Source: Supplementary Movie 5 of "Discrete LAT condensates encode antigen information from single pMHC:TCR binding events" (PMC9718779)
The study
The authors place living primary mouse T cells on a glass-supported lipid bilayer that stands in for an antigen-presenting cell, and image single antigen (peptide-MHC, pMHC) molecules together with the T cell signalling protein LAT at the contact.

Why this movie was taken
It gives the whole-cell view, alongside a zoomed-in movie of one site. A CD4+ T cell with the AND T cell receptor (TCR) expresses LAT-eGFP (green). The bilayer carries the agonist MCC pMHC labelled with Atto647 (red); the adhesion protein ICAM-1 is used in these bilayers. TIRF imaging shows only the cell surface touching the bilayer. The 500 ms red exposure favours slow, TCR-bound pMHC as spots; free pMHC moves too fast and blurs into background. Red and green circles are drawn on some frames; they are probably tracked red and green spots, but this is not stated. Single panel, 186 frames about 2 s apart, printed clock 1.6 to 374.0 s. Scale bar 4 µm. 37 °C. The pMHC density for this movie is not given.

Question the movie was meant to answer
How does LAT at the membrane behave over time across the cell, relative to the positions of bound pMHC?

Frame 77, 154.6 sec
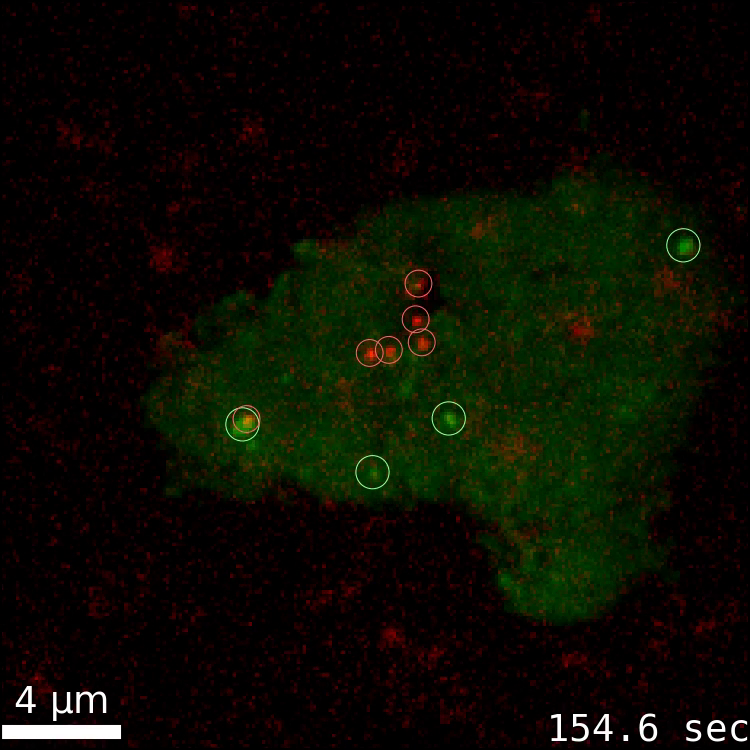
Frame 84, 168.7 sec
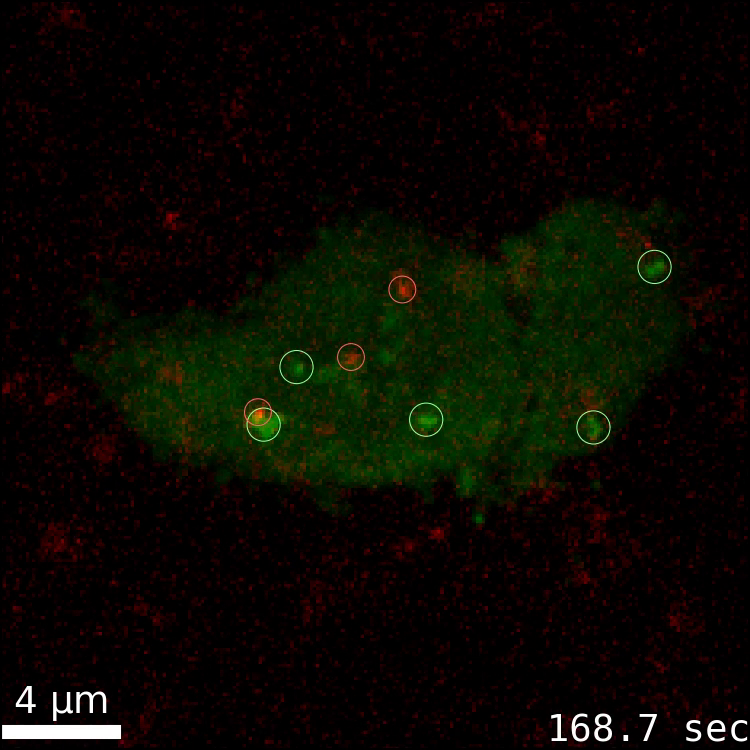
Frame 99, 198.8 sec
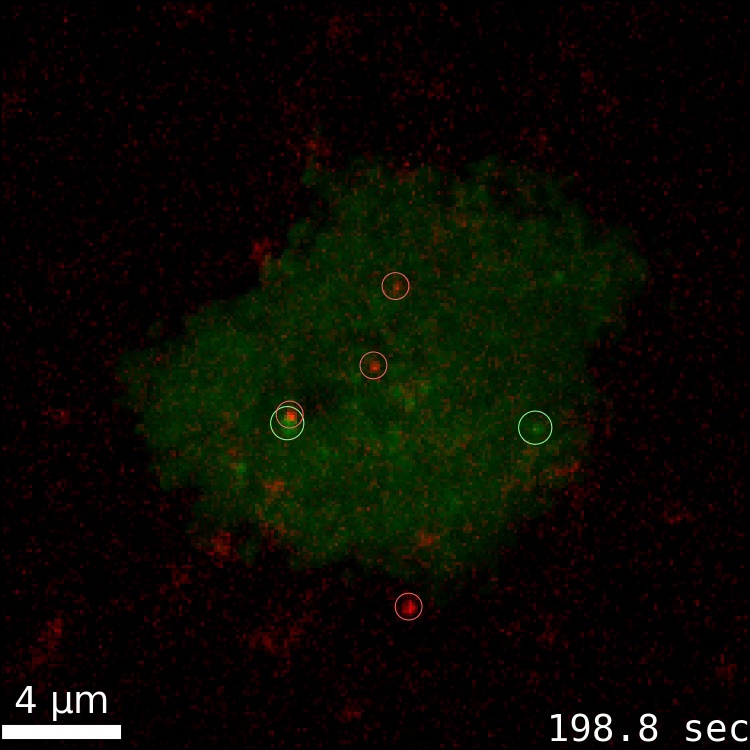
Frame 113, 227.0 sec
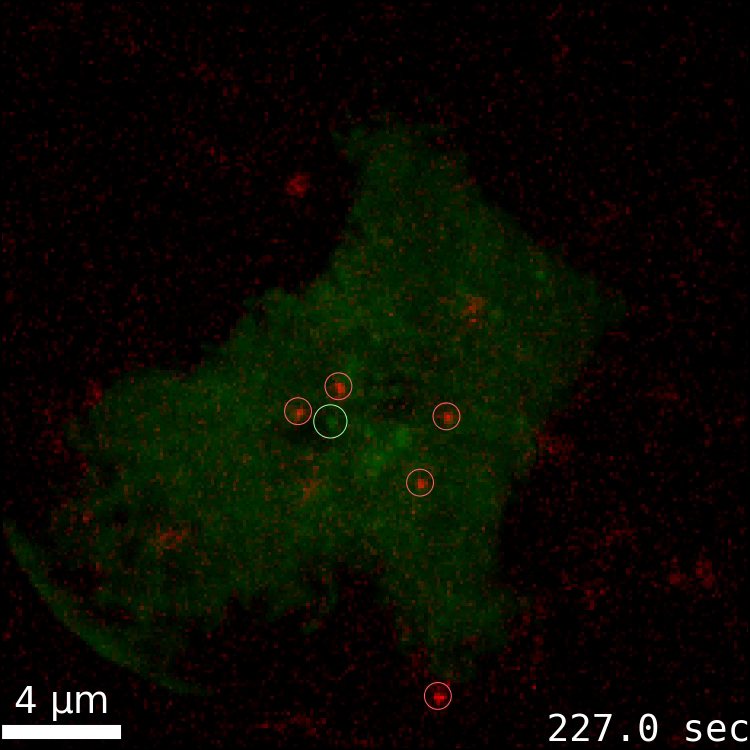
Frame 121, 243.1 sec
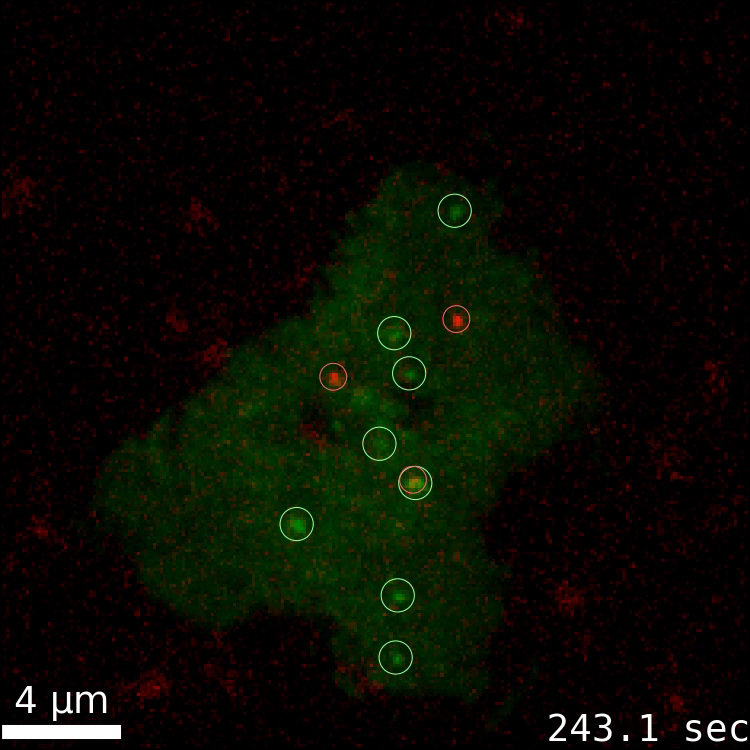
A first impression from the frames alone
Compact pMHC spot left outside the contact after lobe retraction: possibly a TCR-bearing vesicle shed onto the antigen surface. In the frames, the lower lobe retracts about 4 µm by 168.7 s. A bright, sharp pMHC spot then appears outside visible cell membrane, near LAT-bearing remnants. It is tracked to about 227 s, wanders up to about 1 µm between frames, and shifts about 3 µm downward ahead of the advancing lobe. Free pMHC should blur at 500 ms, so something slows this one. The notes favour a bilayer aggregate. From other work, T cells release TCR-enriched vesicles that bind pMHC on bilayers. A shed vesicle or migration-track fragment holding one or several pMHC would explain slow motion, the retraction site and the lack of visible LAT. The shedding reading is inference. An aggregate, or membrane beyond the TIRF depth pushing the spot, is still possible.

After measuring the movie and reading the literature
Slow antigen spot beyond a T cell's edge
In one cell, after a lobe pulled back, one antigen spot of roughly single-molecule brightness stayed outside the visible cell for about 66 seconds, moving about seven times more slowly than free antigen; whether a scrap of cell membrane or the artificial membrane itself held it was not tested.

What would decide the shedding idea was not measured: no TCR label, membrane dye, interference image or cell-free bilayer count exists in these files. What follows rests on one spot in one cell.

The spot is real. After the lower lobe pulls back, a compact pMHC spot lies on bilayer without visible LAT and can be linked in 34 of 34 frames, 81-114, about 66 s, with four weak links. It starts earlier than the printed rings, at the inner flank of the lobe, where nothing similar was present before. It moves 7.2 µm down the image, more than twice the first estimate.

Its mobility is intermediate: D about 0.07-0.08 µm2/s, against a median of 0.004 for 19 tracks under the same cell and about 0.65 for the one free molecule in Movie 1 (printed 0.49). Corrected for motion blur, its brightness fits one labelled pMHC, but no bleaching step was seen. It supplies 16 of the 20 sharpest off-cell detections in the movie, though only 24 of 56 at a looser threshold.

The spot is clearly inside the LAT mask in 1 of 34 frames, and when a LAT arc sweeps over the site it sits in a LAT-poor pocket. Simulated particles free to enter the real outlines stay both outside and near in 2%, but staying outside alone happens in 10%. Particles bounced off the advancing edge keep within range in 64%, yet match the full drift in only 5%. Exclusion from the contact is suggested, not proven.

Shed membrane with TCR (35%) and a slow complex belonging to the bilayer (35%) are level; a TCR on thin, still attached membrane is possible (20%), and so is a chance joining of different molecules (10%). Against shedding: other retractions in this movie left no second such track, 66 s is long for one bond, and the faint green signal is mostly carry-over from red. Movie 8 has one off-LAT spot, but it is almost immobile and lies near other cell signal. I count no repeat.

I found no mention in the parts of the source paper I read; Figs 2-6 were not viewed. Release of TCR-bearing particles on such bilayers by moving cells is published (PMC6128830), and earlier work with this method found only fast random pMHC motion away from cells (PMC3701909). At most this adds one single-molecule case of a known behaviour.

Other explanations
1) Slow bilayer-borne complex (oligomer, aggregate with one dye, extra Ni-NTA anchoring, debris), about 35%. For: needs no cell biology; 66 s fits the reported bleach time of about 99 s; rare dimers acknowledged (Suppl. Fig. 1h); a bulky one would also be kept out of the contact. Against: first seen beside the lobe, no earlier approach seen, not twice as bright, nothing like it off-cell elsewhere in this movie.
2) pMHC bound to TCR on membrane still joined to the cell but outside the TIRF depth or too thin for LAT-eGFP, about 20%. For: stays within 3 µm of the edge, net drift follows the advancing lobe, arcs and ruffles pass it in frames 107-110. Against: step directions are not persistent (mean cosine -0.13).
3) Two or more different molecules joined at the weak links (84, 90, 108, 114), about 10%. Against: the rest of the off-cell field gives almost no chains. This would shorten the 66 s.

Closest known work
Nearest, opened (passages): PMC6128830. T cell microvilli particles carrying TCR are released on planar bilayers with pMHC and ICAM-1, including in kinapses. Same: setting and moving cells. Differs: OTII cells, TCR and membrane labels, mostly later stages. Left as new, only if the shedding reading holds: one labelled pMHC followed on such a particle.
PMC3701909 (opened, passages): same long-exposure method; cell-free regions show only random pMHC motion, single D 0.44 µm2/s. The spot departs from this.
PMC10626418 (opened, passages): fast and slow pMHCII fractions on living antigen-presenting cells; a different membrane.
PMC6748831 (search abstract only): TCR-bearing ectosomes that bind pMHC on bilayers.
PMC9963302 (search abstract only): clathrin/ESCRT release of triggered TCR in vesicles.

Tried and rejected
Green excess as trapped LAT: not supported, mostly red-dependent carry-over; a remainder of about 0.4 counts is not interpretable. Active pushing or pulling: neither shown nor excluded; passive reflected walkers reach the observed drift in only 5%. Many-dye bright aggregate: brightness does not exceed in-cell spots. First Movie 8 chaining failed partway and caught border artefacts; redone with borders and clock removed. Upper-left off-cell chain, frames 61-71: dim, large jumps, not counted.

